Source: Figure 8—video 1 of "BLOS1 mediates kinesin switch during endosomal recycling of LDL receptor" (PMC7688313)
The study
The authors study how the LDL receptor is recycled to the cell surface in liver cells. They test the part played by BLOS1, a small protein shared by two complexes (BLOC-1 and BORC), and by microtubule motors of the kinesin family, using knockout mice, cultured hepatocytes and the human liver line Hep G2.

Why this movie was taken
It follows individual BLOS1 puncta in living cells over time. Cells express BLOS1 fused to GFP (green). The caption does not name the cell type; it is probably Hep G2, used for the companion video. Left: the fluorescence image, with two puncta, A and B, marked by dashed circles; small magenta circles also appear inside them. Right: plots of fluorescence intensity against time for A (top) and B (bottom), in full from the first frame. Arrows mark time points picked out by the authors. Frames are 0.58 s apart; the printed clock (min:s) runs from 00:00 to 01:55. Scale bar 5 µm. Imaging depth is not stated.

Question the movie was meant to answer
How do the position and brightness of single BLOS1 puncta behave during the recording?

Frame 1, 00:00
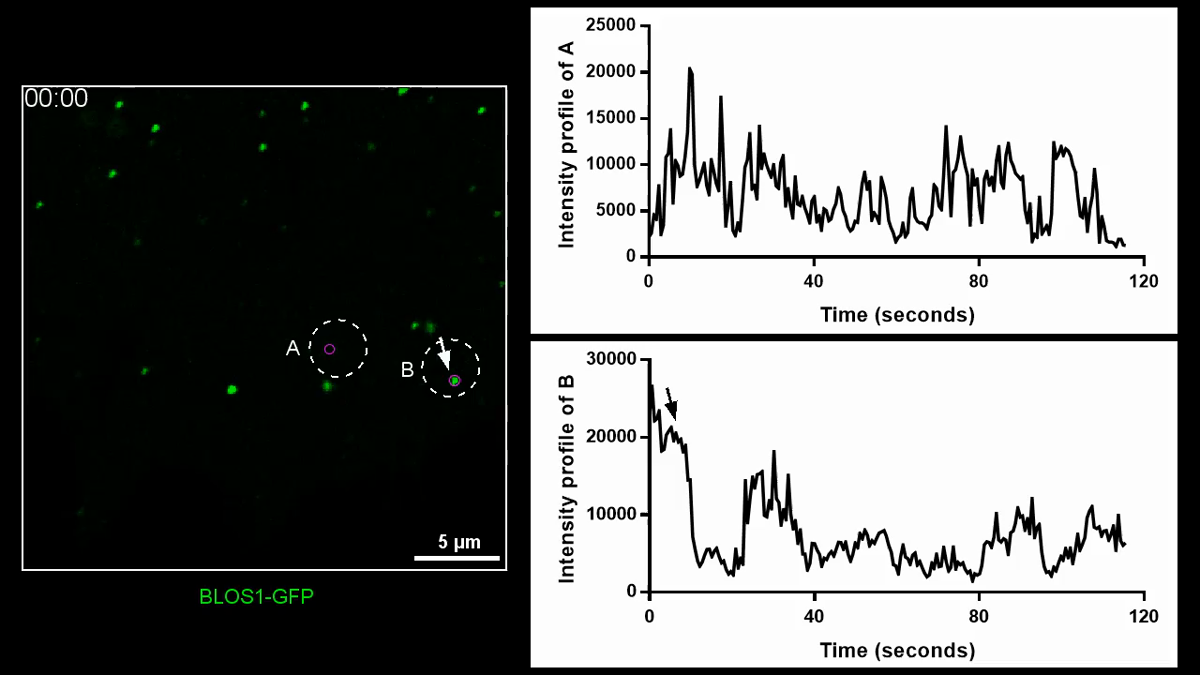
In liver cells, the LDL receptor carries LDL in by endocytosis, releases it in acidifying endosomes, and returns to the surface in recycling carriers. BLOS1 belongs to two cytosolic complexes that act on this endolysosomal system: BLOC-1, which in other cells is needed to lengthen recycling tubules that carry the kinesin KIF13A (PMC9081326), and BORC, which couples lysosomes to kinesins for movement toward the cell periphery (PMC7478246). BLOS1 therefore sits where membrane sorting could meet microtubule transport. The movie tests whether single BLOS1 assemblies stay put, travel, or gain and lose protein.

At the start, BLOS1-GFP is concentrated in scattered puncta of widely differing brightness. A very dim haze between them, probably cytosolic BLOS1-GFP, outlines the cell margin about 3–4 µm beyond B and 7–8 µm beyond A, so both sites lie in peripheral cytoplasm. The puncta are probably clusters of complexes on endosomal or lysosomal membranes, but no membrane, LDL receptor or microtubule marker is present to identify them. Site B holds a compact, bright punctum, and its trace begins near its maximum. Site A has almost no signal, about a tenth of B's, although a separate punctum lies just outside its circle. A's low signal may mean that little BLOS1 has assembled there, or that the structure lies elsewhere or out of focus. One frame cannot reveal movement or turnover.

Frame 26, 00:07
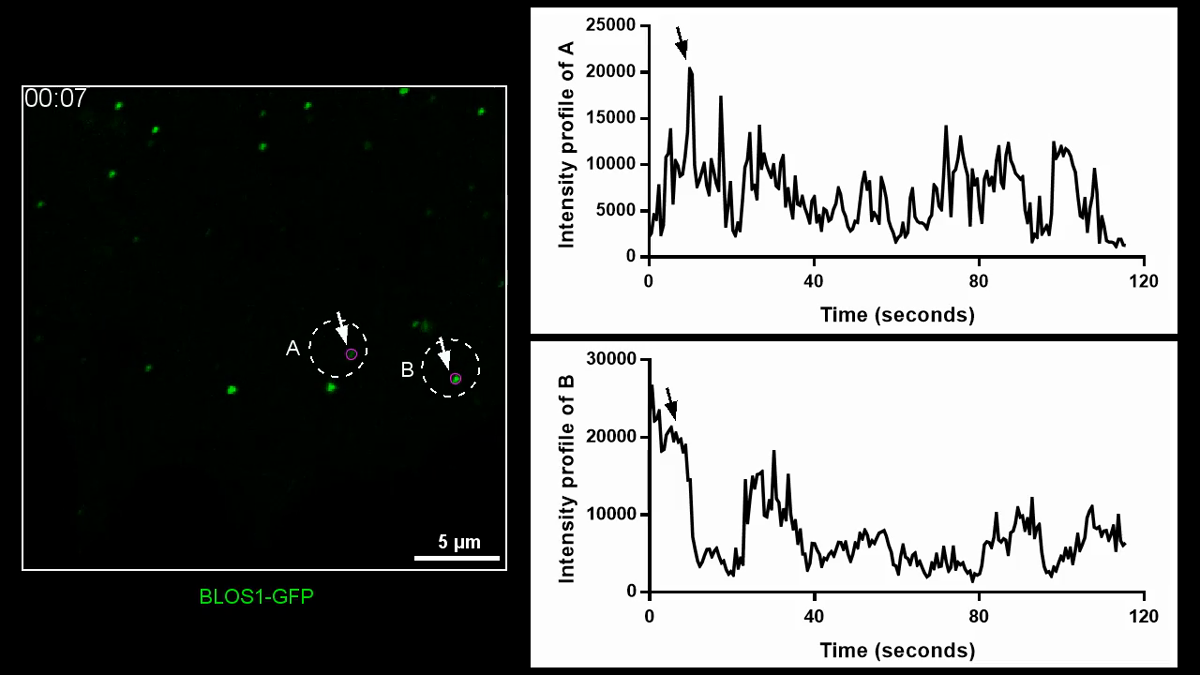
BLOS1 becomes detectable at site A while B's assembly holds its place. A's trace climbs from about 2,000 to nearly 14,000 by 5 s, when a small punctum shows inside the tracking circle, then settles near 9,000–10,000 at 7 s, just before its tallest peak. This could be BLOS1 complexes gathering on a membrane, but a carrier rising into focus would look the same.

The tracked position at A shifts about 1.4 µm, but most of that comes while the circle is nearly empty. Once the punctum is clearly visible, from about 4 s, it moves only about 0.4 µm, so there is no good evidence for motor transport. B's punctum barely moves, suggesting it is tethered or paused, while its signal falls from about 27,000 to 20,000. Stationary puncta elsewhere lose only about a tenth over the same seconds, so bleaching accounts for part of B's decline; the rest may be BLOS1 leaving or the carrier tilting slightly out of focus.

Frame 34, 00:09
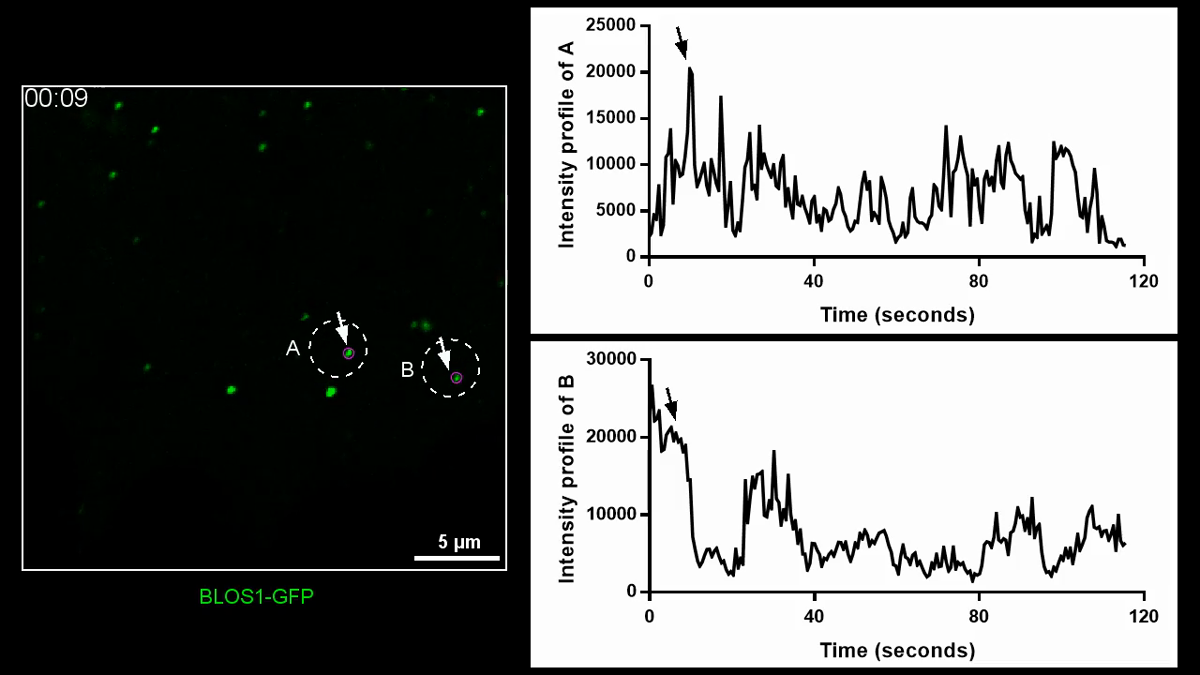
BLOS1 signal now moves in opposite directions at the two sites: A's punctum roughly doubles, from about 9,000 toward its 20,000 peak, while B's falls from about 20,000 to near 14,000. Both stay within a fraction of a micrometre of where they were, so brightness changes here without sideways travel. A does not brighten alone: the separate punctum just outside its circle gains about 40% at the same time, and a faint punctum flashes up beyond the circle's other side. Puncta farther off hardly change, so these structures near A were probably shifted together into focus, with B tilting the other way.

No second punctum visibly merges into A, and B sheds no visible fragment. Cytosolic complexes could still be binding at A and leaving B, but that would not explain why A's neighbours brighten with it.

The faint punctum shifts about 0.9 µm toward A in the 0.6 s between its first two appearances. That is compatible with motor speed, but one step cannot establish directed transport.

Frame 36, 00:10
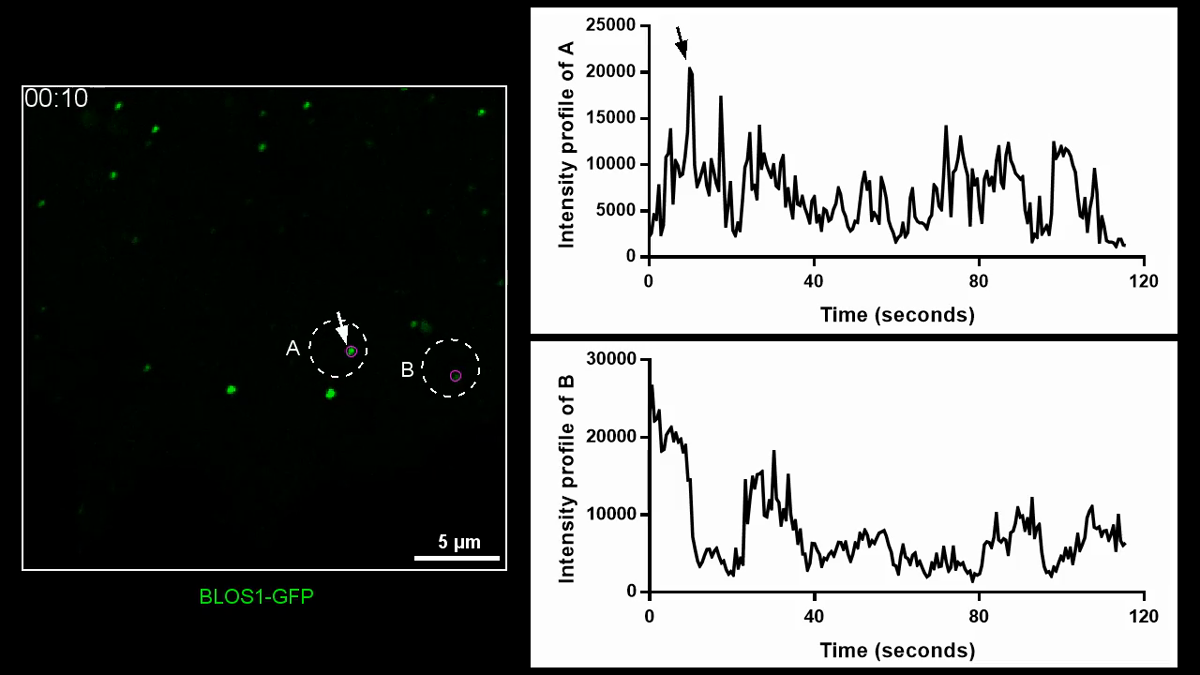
B's BLOS1 assembly abruptly loses most of its visible signal while A's stays near its peak. B's trace halves, from about 14,000 to 7,000, within roughly a second, leaving a barely visible spot about 0.15 µm from its former position, so sideways escape is unlikely. The slow decline has become a sudden drop. Complexes could be detaching from the membrane together, but a carrier slipping out of focus probably explains this speed more easily. The trace's partial rebound from about 23 s would fit a return to focus, rebinding, or another punctum entering the tracked spot.

A shifts only about 0.2 µm and holds near 20,000. The brightest neighbours also persist, so the loss at B is local. The faint punctum beside A has vanished, giving no support for the suggested directed approach; fusion with A is unlikely, since it was over 2.5 µm away. One of two puncta near B also dims, so such fluctuations are not unique to B.

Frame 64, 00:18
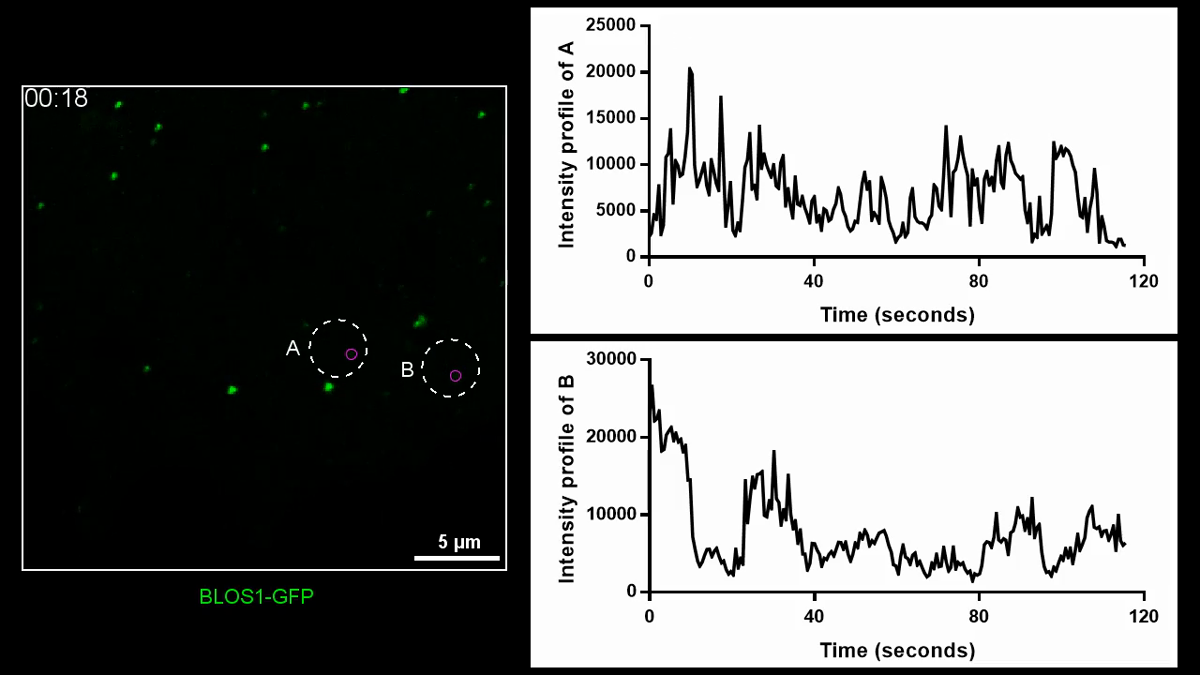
BLOS1 at site A drops steeply, as B's did, so neither punctum keeps a stable amount of visible protein. A's trace falls from about 20,000 to 8,000 within roughly 1.5 s, flickers at 7,000–10,000, spikes near 17,000 at about 17 s, then collapses, leaving its circle almost empty. The tracked position moves only about half a micrometre, with no visible sideways departure. Whole coats of complexes could detach and rebind, but a one- or two-frame spike is more easily explained by a small carrier bobbing through the focal plane.

B stays low, at about 2,000–6,000, so its loss lasts seconds rather than being a momentary flicker. The pair of puncta beside B brightens meanwhile, while the brightest puncta elsewhere persist almost in place, perhaps on larger or better-anchored organelles.

A faint punctum beside A reappears at 11–13 s, drifting about 0.7 µm, fades, and flashes up again nearby at 18 s, so its earlier disappearance did not show that it had left.

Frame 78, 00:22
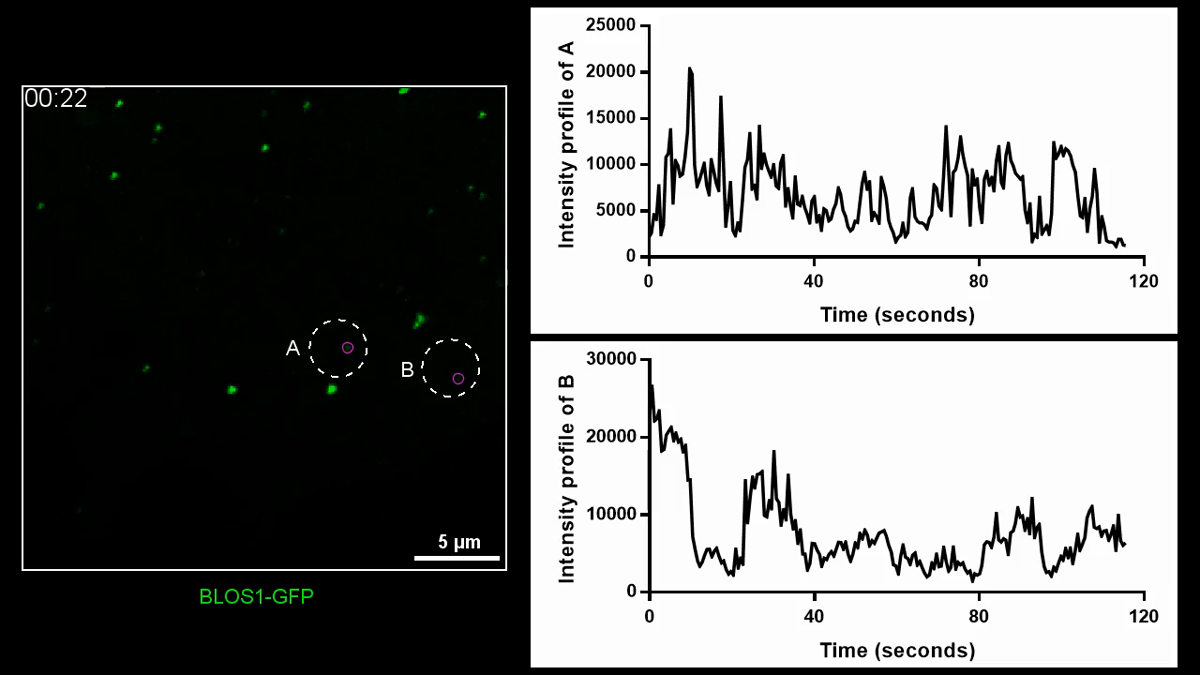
Both sites now hold little detectable BLOS1, though A's structure had probably not gone for good when its signal collapsed. A faint punctum returns inside A's tracking circle at about 20 s, as its trace climbs briefly from about 3,000 to 8,000, then falls to near 2,000 by about 21 s. Reappearing within about half a micrometre in under two seconds suits a small carrier wavering in depth. Rapid detachment and rebinding of complexes on a membrane that stayed put remains possible.

B stays near its minimum, about 2,000–4,500 apart from a one-frame blip near 5,500 at 21 s, so the two sites are low together only by overlap: B has been dim for over ten seconds, A only in short bouts. The bright punctum just outside A persists, and the pair beside B begins to brighten at about 22 s, again arguing against a general loss of fluorescence.

A's tracked position then jumps about half a micrometre while almost no punctum is visible, so that step is not evidence of transport.

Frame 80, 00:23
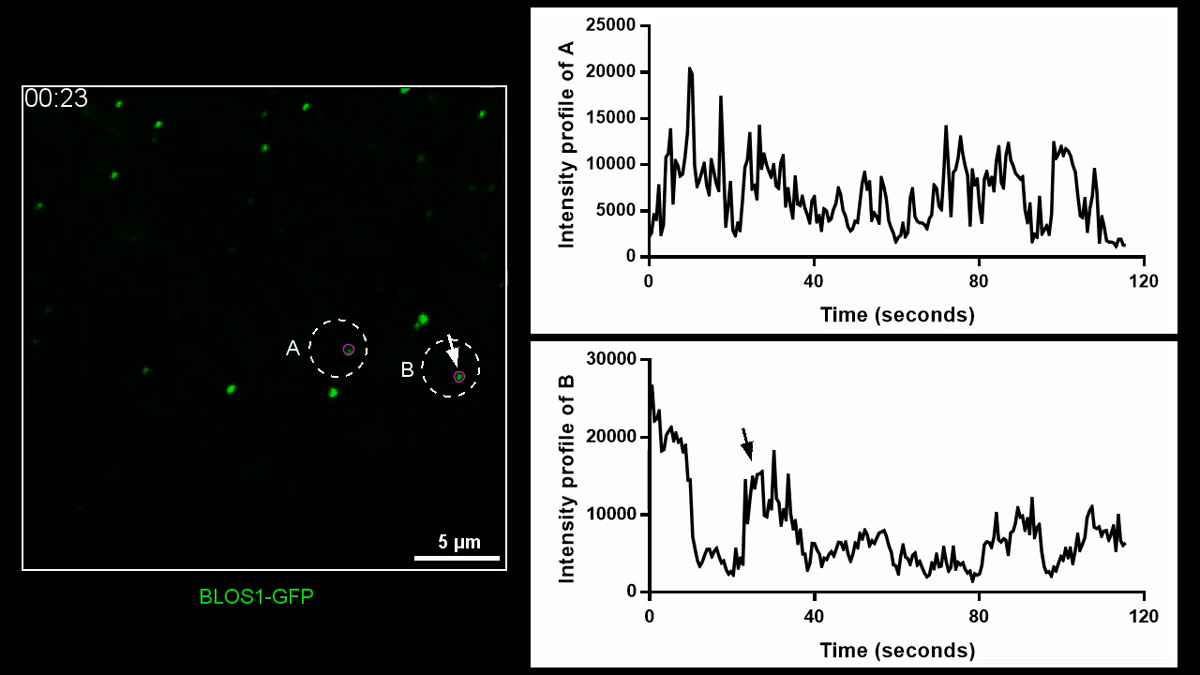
B's site regains BLOS1 almost as abruptly as it lost it: a small punctum, the event the authors' arrow marks, fills a tracking circle that was empty a second earlier. The trace jumps from about 3,000 to 14,000 within roughly one or two frames, about half its starting level. The tracked position shifts only about 0.1 µm, and no neighbour visibly travels in, so BLOS1 did not reach B by visible sideways transport.

B does not brighten alone. The pair of puncta beside it, about 4 µm away, jumps by more than a third in the same frame after beginning to brighten a second before, and A's punctum returns as its trace starts to climb. Neighbours of different depth changing together point to a small shift of cytoplasm or focus that brings B's structure back into view, rather than BLOS1 assembling at B. The brightest stationary punctum near A barely changes, perhaps because it is thick or already centred in focus. Some rebinding of BLOS1 at B cannot be excluded, and without a membrane marker B's identity cannot be confirmed.

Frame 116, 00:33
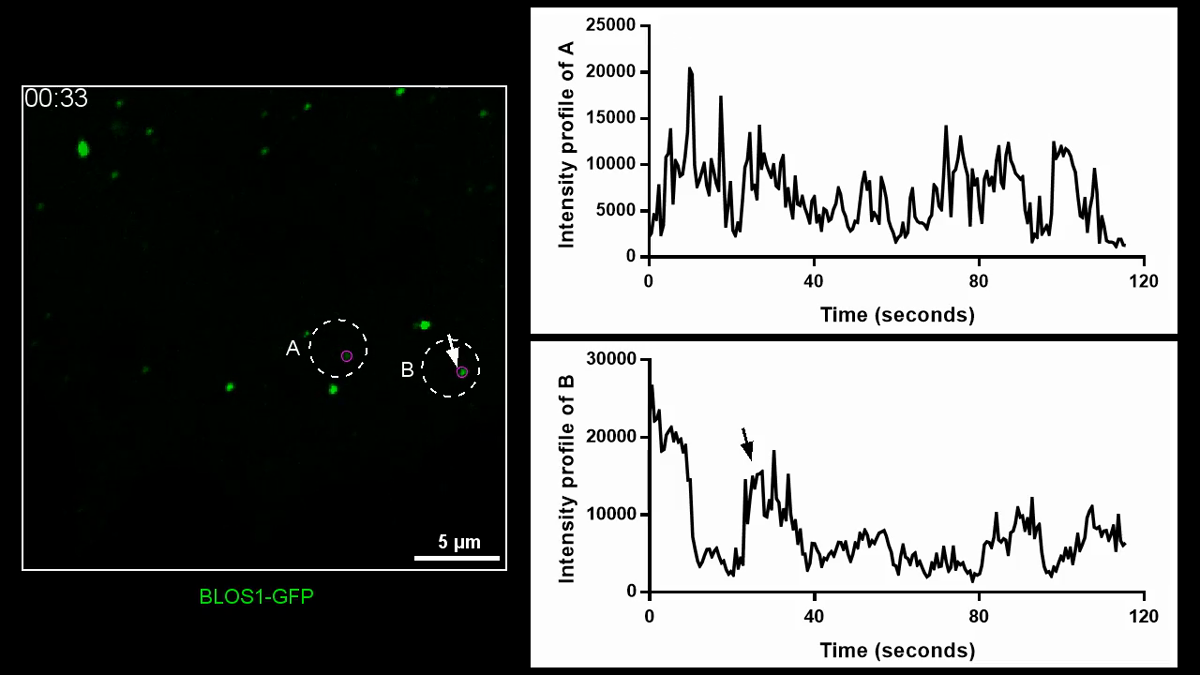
A and B both keep detectable BLOS1 for most of this interval, and their traces now rise and fall largely together, as a shared change in depth would make them do. B fluctuates between roughly 9,000 and 18,000, peaking near 30 s, while A reaches about 14,000 near 27 s and then weakens. Several puncta toward the far side of the cell dim by about a third as A and B brighten, so part of the field has probably left focus as theirs entered. Each tracked position shifts only about 0.4 µm, so both look confined.

Elsewhere, a much larger BLOS1 structure, about 1.2 µm long, appears whole in a single frame at 29 s, over faint blurred signal, so an organelle or cluster probably entered focus rather than assembling at once. It then travels about 1.5 µm in 3 s while staying sharp, and stops. About 0.5 µm/s followed by a pause suits motor transport.

The faint punctum beside A returns and runs about 1.5 µm toward A between 25.5 and 27.3 s, nearly straight, at 0.8 µm/s. It then backtracks and shuttles near the circle's edge. Runs and reversals like these are what opposing kinesins and dynein produce on one vesicle (PMC10662051), although no motor is labelled here.

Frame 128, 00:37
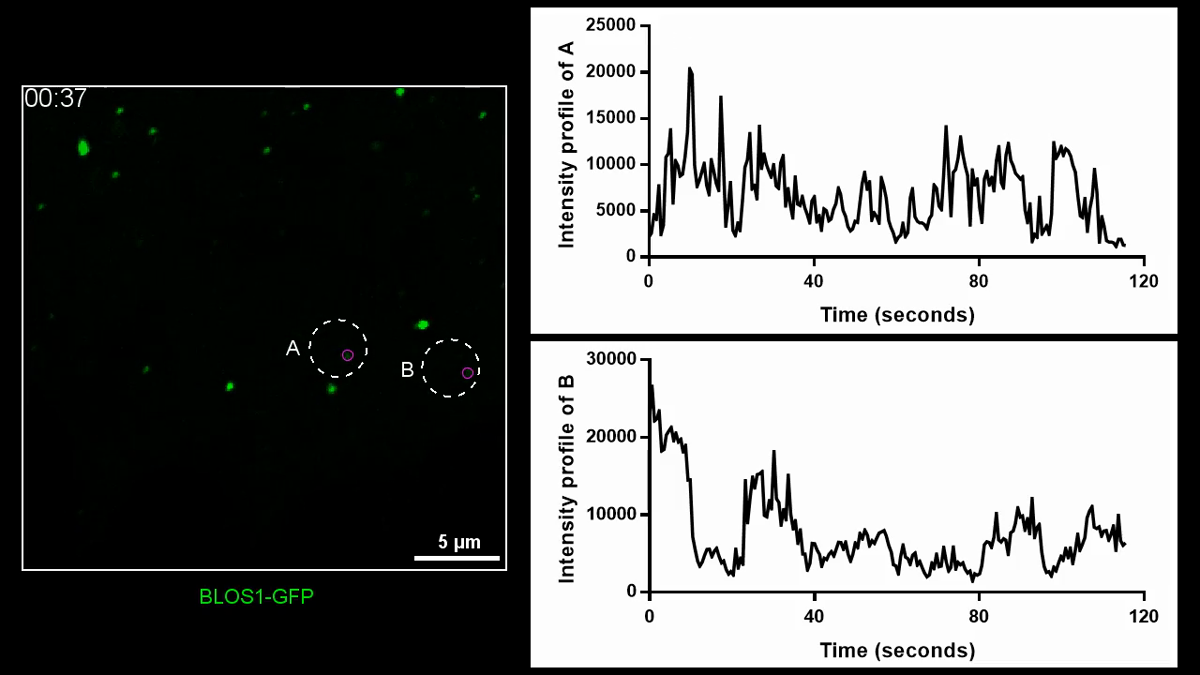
B's second bright episode ends here, after about 13 s, so visible BLOS1 at this site comes and goes in bouts rather than building to a lasting level. B's trace peaks briefly near 15,000 at about 34 s, then falls to roughly 5,000–6,000 by 37 s, leaving its tracking circle nearly empty and the authors' arrow withdrawn. The punctum dims almost in place; the final 0.3 µm shift of the circle comes with hardly any signal, so it does not show transport.

A has already weakened and now flickers between about 4,000 and 9,000, while the punctum just outside its circle dims by about a third. This shared fading makes a small local change in depth more plausible, although the large structure and the brightest punctum beside B remain steady. BLOS1 detaching from stationary membranes is still possible. Bleaching alone cannot explain B's repeated losses, since its signal recovered after the first.

The faint punctum at A's edge retreats about 1 µm by 34 s and then disappears, so its approach was shuttling rather than delivery to A.

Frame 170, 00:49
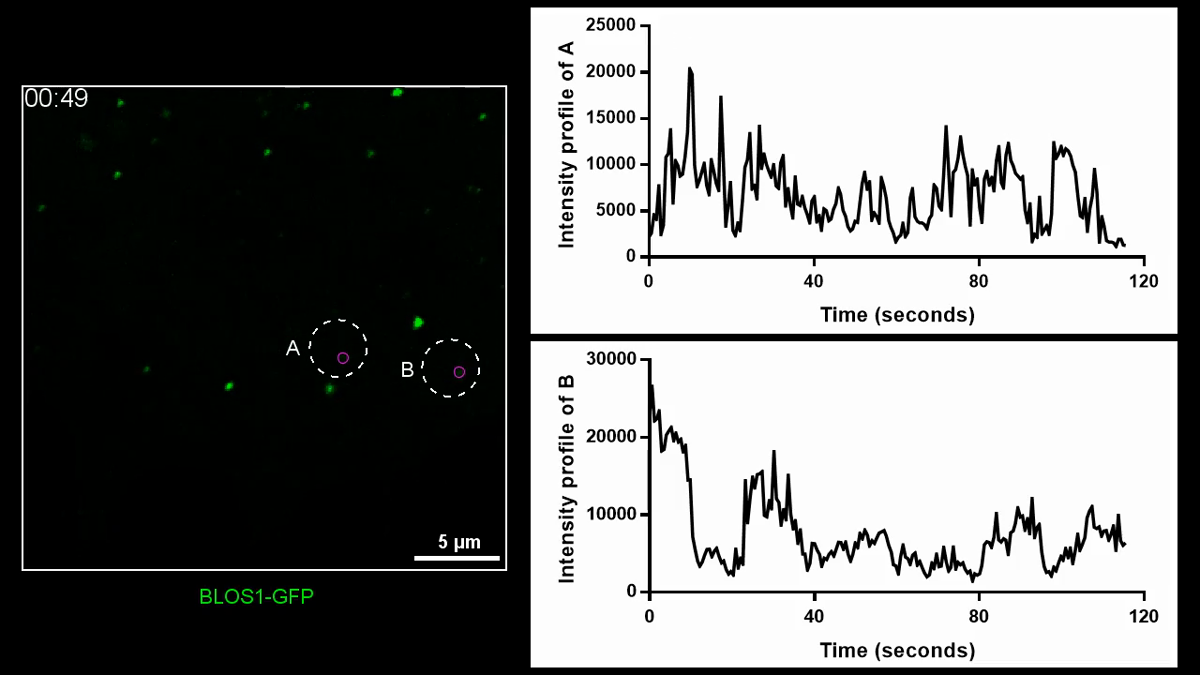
A and B stay in a low state, with only faint BLOS1 at either site. A's trace fluctuates between about 3,000 and 7,500 and B's between about 2,500 and 6,500, with no bout like B's earlier ones. The tracked positions wander by 0.3–0.5 µm, but with so little signal they say nothing reliable about transport.

The large BLOS1 structure far from both sites loses most of its peak signal in a single frame at 40 s, leaving a broad, dim patch, sharpens partly at 45 s, then almost vanishes. Blurring and partial return in place suit an organelle shifting in depth better than BLOS1 coming off its membrane. Its size therefore did not mean stable anchoring.

Near it, two puncta about 2 µm apart move together between 37 and 39 s, each just over 1 µm in much the same direction at about 0.6–0.7 µm/s, while the large structure and another neighbour stay put. Moving in parallel suggests they share a track or are attached to one moving structure. The punctum outside A dims and recovers, and another emerges elsewhere by 42 s and persists, so most changes remain local.

